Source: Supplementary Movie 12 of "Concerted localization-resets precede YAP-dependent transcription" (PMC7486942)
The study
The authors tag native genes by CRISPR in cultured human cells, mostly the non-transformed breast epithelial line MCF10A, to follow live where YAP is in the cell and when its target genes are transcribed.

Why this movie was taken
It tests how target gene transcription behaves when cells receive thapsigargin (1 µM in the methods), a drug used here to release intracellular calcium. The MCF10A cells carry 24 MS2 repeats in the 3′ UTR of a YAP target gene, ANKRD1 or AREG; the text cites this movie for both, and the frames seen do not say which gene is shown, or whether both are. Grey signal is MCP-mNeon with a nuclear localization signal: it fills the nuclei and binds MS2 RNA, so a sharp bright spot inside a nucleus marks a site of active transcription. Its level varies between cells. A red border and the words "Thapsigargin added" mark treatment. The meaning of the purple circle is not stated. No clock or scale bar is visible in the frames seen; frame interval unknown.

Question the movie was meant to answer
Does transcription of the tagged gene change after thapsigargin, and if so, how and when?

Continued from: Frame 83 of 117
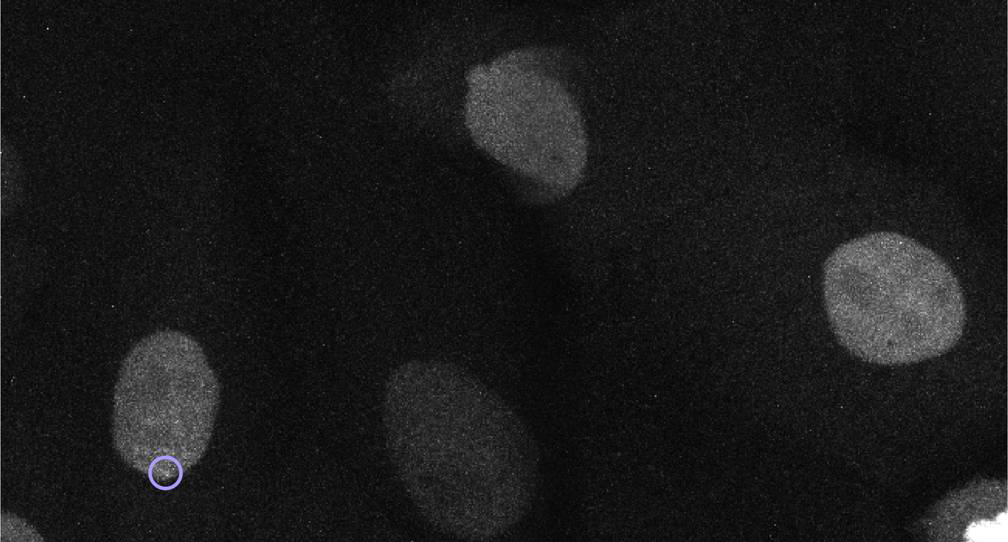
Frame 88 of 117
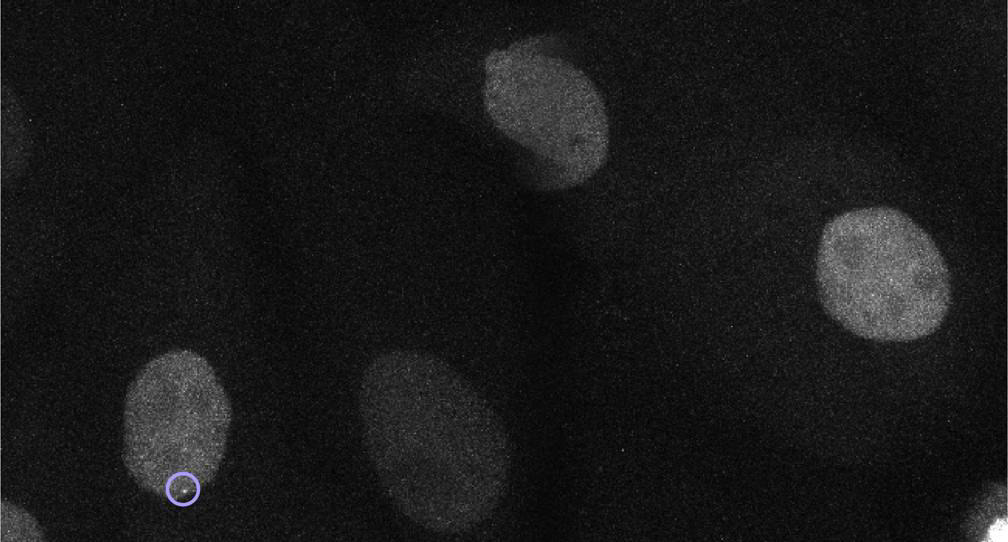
The left oval nucleus goes on firing AREG intermittently before any drug. Its lower-edge site stays faint for one more frame, is not distinct in the next three, then returns at the same pole as a single sharp point. Repeated return to one nuclear position fits a locus that the promoter switches on in short bursts, though a small tilt or focus change could shorten or hide some of them. Midway, a weak circled point appears in the lower right of the nucleus for one frame. It lies about a third of a nuclear width from the proposed second allele and closer to the pole site, so it does not confirm that allele; it may be the pole site displaced by a tilt, or noise.

The right-hand nucleus stays quiet while its probably nucleolar patches grow clearer, and it now moves upward, reversing its earlier descent. The two central nuclei also show no site. With each nucleus taking its own course, cell migration continues, and active transcription remains confined to one visible cell.

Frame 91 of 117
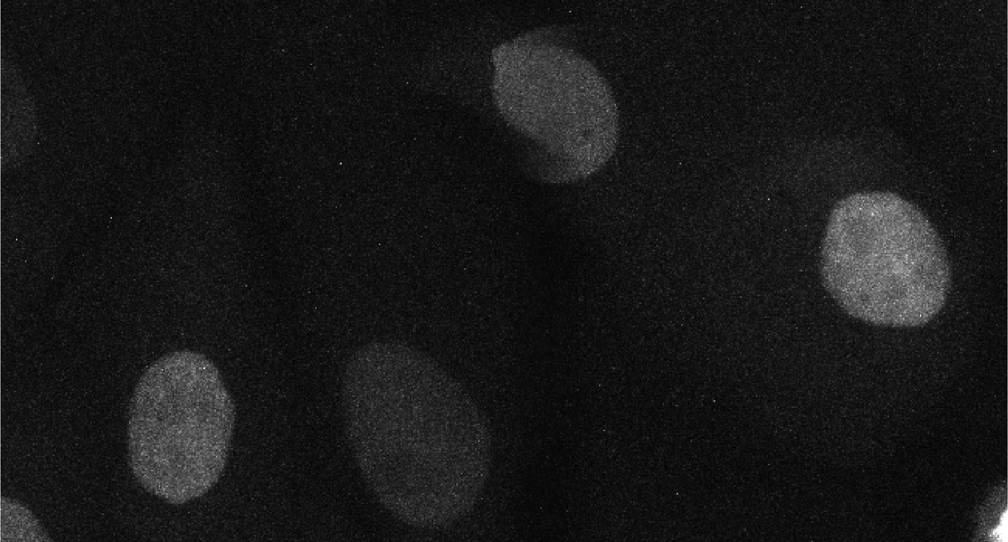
The left oval nucleus has fallen quiet: its AREG site at the lower pole, sharp in the last note, is gone one frame later and stays absent for three frames, still before any drug. Its MCP pool and outline hardly change, so reporter loss is unlikely. The promoter has probably entered an off period, with the finished RNA released from the gene, although a small focus shift could still hide a weak site. A gap of similar length preceded the last reappearance, so this silence fits the sporadic baseline.

No other cell takes over. The right-hand nucleus ends with a slightly brighter, diffuse patch between its probable nucleoli, but a transcription site should be a compact point, so this is more likely noise or uneven nucleoplasm. That nucleus continues upward while the lower central one moves toward the left oval nucleus, so the cells keep migrating separately without visible AREG output. Motility alone is therefore not accompanied by detectable firing here.

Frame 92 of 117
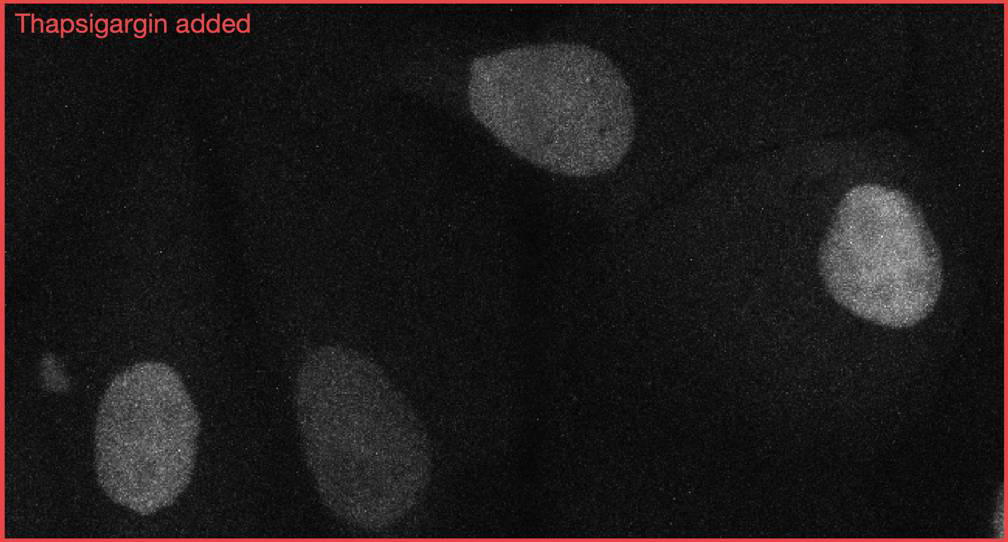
Thapsigargin has now reached the AREG-tagged cells, but no nucleus shows a convincing transcription site in this first treated frame. The left oval nucleus keeps the silence it entered before the drug. The upper central nucleus has one faint point near its upper right, barely above noise, which would have to persist. The lack of a clear site is not evidence against induction, since calcium signalling, YAP/TEAD recruitment and transcription up to the MS2 repeats all take time.

Nuclear shape does not respond uniformly. The upper central nucleus spreads by about a third and loses its dim margins, as if it had flattened or unfolded, so a locus in its formerly dim part could have been hidden until now. The right-hand nucleus narrows, while the left oval and lower central ones keep their size. That argues against one shared calcium-driven compression. The two left-hand nuclei jump outward about ten times farther than their usual step while the other two hardly move, and all four MCP pools brighten, so recording was probably interrupted for drug addition while cells kept moving.

A small, weakly MCP-labelled body appears beside the left oval nucleus. Lying outside it, this is not a transcription site; it may be a micronucleus, a cell fragment or debris.

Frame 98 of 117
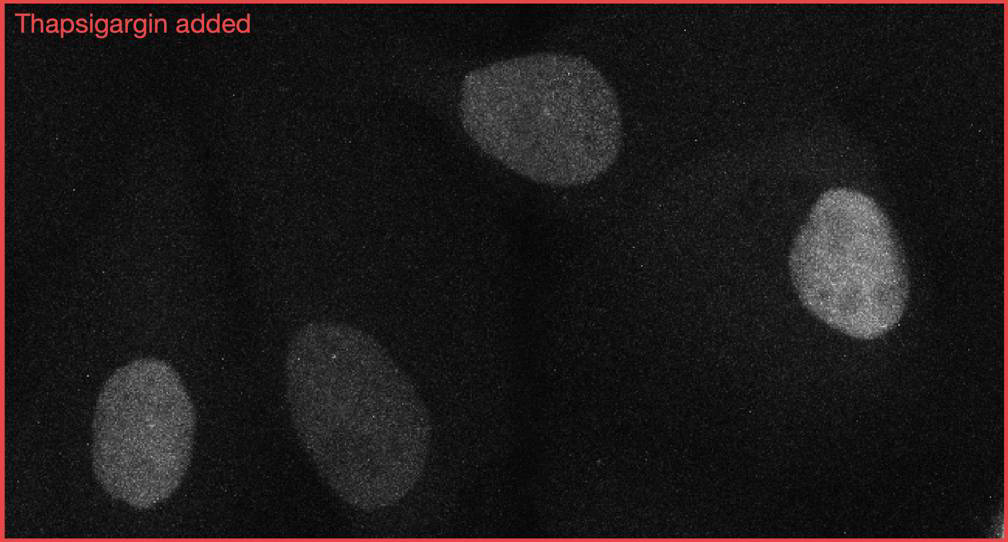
AREG now fires in two cells that were mostly quiet before thapsigargin, and probably weakly in a third. The upper central nucleus turns its faint point into a sharp site near its upper right one frame after the first treated frame and holds it for four frames, weakening partway. The right-hand nucleus follows two frames later, with a bright site at its lower margin lasting two frames. The lower central nucleus shows a small point near its upper left, seen in one frame and again at the end in the same nuclear position, about where it had one before the drug. New activity in separate cells fits calcium release promoting bursts, perhaps through YAP/TEAD. But the first site appears so soon that its polymerases may have started before the drug, and the spreading of that nucleus may have brought its locus into view.

The two bright sites fade in the same frame and stay absent. Their bursts may have ended together, but a shared focus shift is also possible. The left oval nucleus, the most active before treatment, remains silent, so the response is not uniform.

The small body beside the left oval nucleus leaves the field while that nucleus barely moves, making a micronucleus of that cell unlikely.

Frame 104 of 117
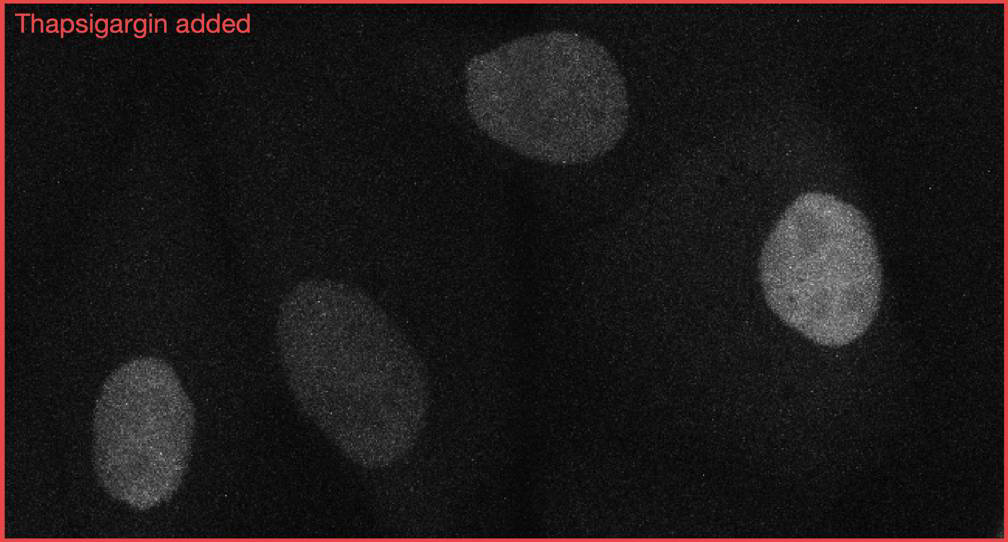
All four cells have now probably fired AREG since the drug, and for two frames three of them show a site at once, the broadest activity so far in this sequence. The left oval nucleus restarts first at its familiar lower pole, drops out for two frames, then returns sharply for two more. The upper central nucleus refires near its earlier site for three frames, weakening at the end, and the right-hand nucleus gives a single-frame point at its lower margin. The lower central nucleus keeps its small upper-left point in most frames, uncircled but fixed in nuclear position, which noise would not do; its low MCP probably makes the site look weaker than the firing is. My note that the left oval cell stayed silent after the drug described only a pause.

Reuse of old positions suggests the same loci are being switched on again. This overlap across cells strengthens the case for calcium-driven induction, perhaps through YAP/TEAD, although coincident baseline bursts remain possible. By the last frame only the faint lower central point remains. Since that cell keeps its point while the others lose theirs, short bursts ending separately explain the losses better than one shared focus shift.

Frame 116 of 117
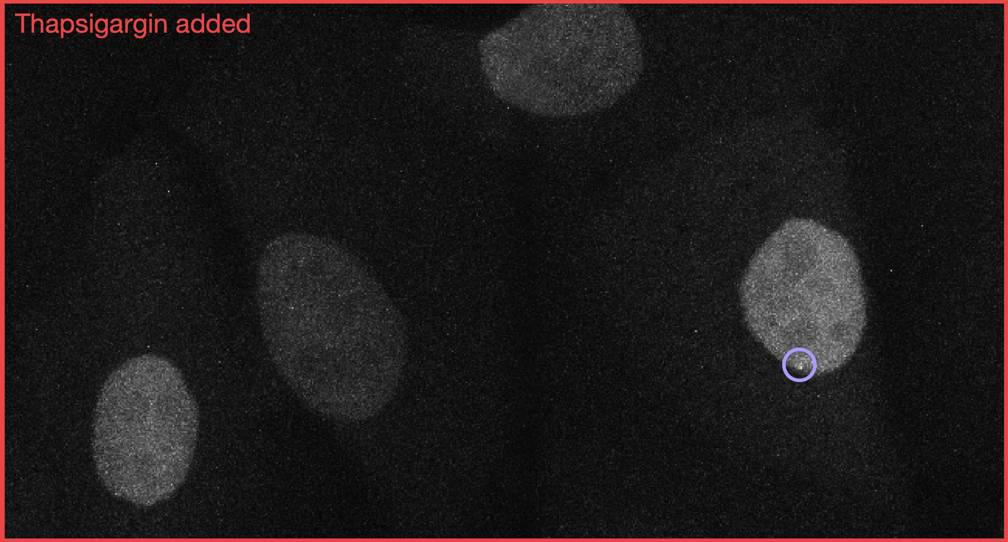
All four remaining cells now show an AREG site in the same frame, early in this interval, the only moment of complete overlap in the sequence. Otherwise each keeps its own rhythm. The left oval nucleus fires first at its lower pole, and the upper central nucleus refires near its old site for three frames. The lower central nucleus then holds its upper-left site for most of the interval, bright enough to be circled several times, so its low MCP level did not prevent detection. The right-hand nucleus follows with the longest burst of the later frames, bright at its familiar lower margin for six frames and weaker by the end, probably as completed transcripts leave faster than new ones form. The left oval nucleus fires again for two frames and stops while the right-hand site persists, which favours largely independent bursting over a shared focus shift or strict synchrony.

Before the drug, most firing came from one cell. This spread supports calcium release making AREG bursts likelier, perhaps through YAP/TEAD, without holding the gene on. With four cells and no vehicle control here, chance or time-dependent change remains possible.

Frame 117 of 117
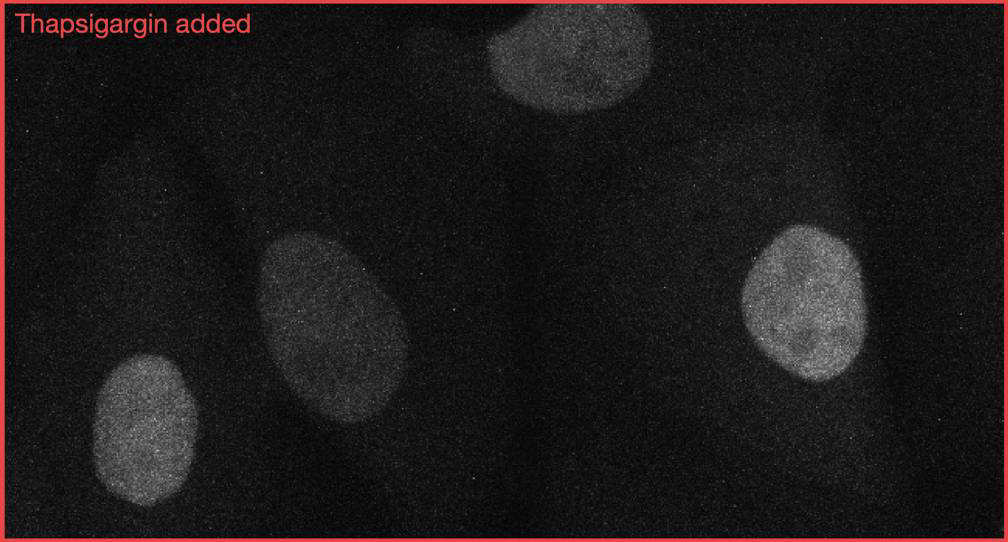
The right-hand cell's AREG burst is no longer detectable: the lower-margin site, already weakening, is gone in this last frame. The MCP pool in that nucleus remains strong, so reporter loss does not explain the silence. Most likely the remaining nascent transcripts were released with few polymerases behind them, though a small tilt or focus change could also have hidden a weak site. The left oval and lower central nuclei show no convincing site either. The upper central nucleus, now half out of the field, has a bright uncircled point at the border, just where its site should have moved to; it is probably firing again, but the edge makes this uncertain.

Thapsigargin does not hold AREG on. What differs from baseline is that firing spread from mainly one cell to all four, while the left oval cell, active before, fired no more often. That fits calcium release making promoter switching more frequent in quiet cells, perhaps through YAP/TEAD, but YAP was not seen and the sample is small. ANKRD1 changed in the same direction, and in all three of its cells.

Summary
In MCF10A cells, YAP works with TEAD to drive genes such as ANKRD1 and AREG. Nascent MS2-tagged RNA gathers MCP-mNeon into a nuclear spot while a gene is transcribed. Thapsigargin blocks SERCA, so calcium leaks from the ER. YAP and calcium are not visible here.

The first sequence, titled ANKRD1 (frames 8–59), starts with weak, sporadic firing: the round nucleus now and then, the two-lobed nucleus in frames 21–32, the elongated one from frame 32. After addition at frame 34, the same sites fired far more steadily: the elongated nucleus in almost every frame and brightest near frame 47, the round one mainly in frames 34–47 and 55–58, and the two-lobed one from frame 43 to the end.

The AREG sequence follows a title at frame 60. Before the drug, the left oval nucleus burst repeatedly (frames 68–88), the right-hand nucleus once (frame 72), and the lower central one perhaps briefly (frames 70–72). After addition at frame 92, the upper central nucleus fired from frame 93, the right-hand one from 95 and the lower central one weakly from 96; the left oval nucleus restarted at 99. All four held a site together at frame 107. The cells probably migrated throughout.

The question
Yes in direction, with limits. A site is detectable in more frames after thapsigargin for ANKRD1 in all three nuclei (elongated 5 of 26 frames before and 24 of 26 after, two-lobed 10 and 17, round 7 and 19). For AREG it rises in three of four: the right-hand nucleus goes from 1 of 25 frames to 11 of 26, the upper central from none to about 12 and the lower central from about 3 to 16, while the left oval stays level (9 and 8). ANKRD1 mostly becomes more continuous at active loci; AREG spreads to quieter cells as transient, staggered bursts.

Onset differs between cells, from the first frames after the mark (frames 34–37 and 93–96) to about nine frames later (two-lobed nucleus). The earliest sites may not be drug-driven: the nuclei jump and brighten just before frame 34 and at frame 92, which suggests a pause or refocusing, and the upper central nucleus spreads out at frame 92, possibly exposing its locus. The movie shows no clock; the study's other MS2 movies that do run at 5 min per frame. Few cells, weak spots and the lack of a vehicle control prevent a firm conclusion. A YAP role cannot be tested here: raised calcium inhibits YAP in glioblastoma cells (PMC8275986), and ER stress is another possible route.

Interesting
Sites returned to the same nuclear positions before and after the drug, some at the nuclear margin (elongated, two-lobed and left oval nuclei) and some inside it (round and lower central nuclei). The drug thus seems to act on loci already able to fire. I am fairly confident of the positions. DNA labelling of the locus, imaged in three dimensions, would test this.

The four-cell overlap at frame 107 need not mean synchrony. If each nucleus fired independently at its own post-drug rate, about one such frame in 26 would be expected. Confidence is moderate, because neighbouring frames are not independent. Many cells filmed together with a calcium reporter would show whether bursts share a trigger.

The left oval nucleus showed two candidate AREG sites in frames 75–76, which then vanished together. Two alleles may share an input from the cell, but a focus shift is equally likely, so confidence is low. Fast z-stacks in cells with a known number of tagged alleles would separate these possibilities.

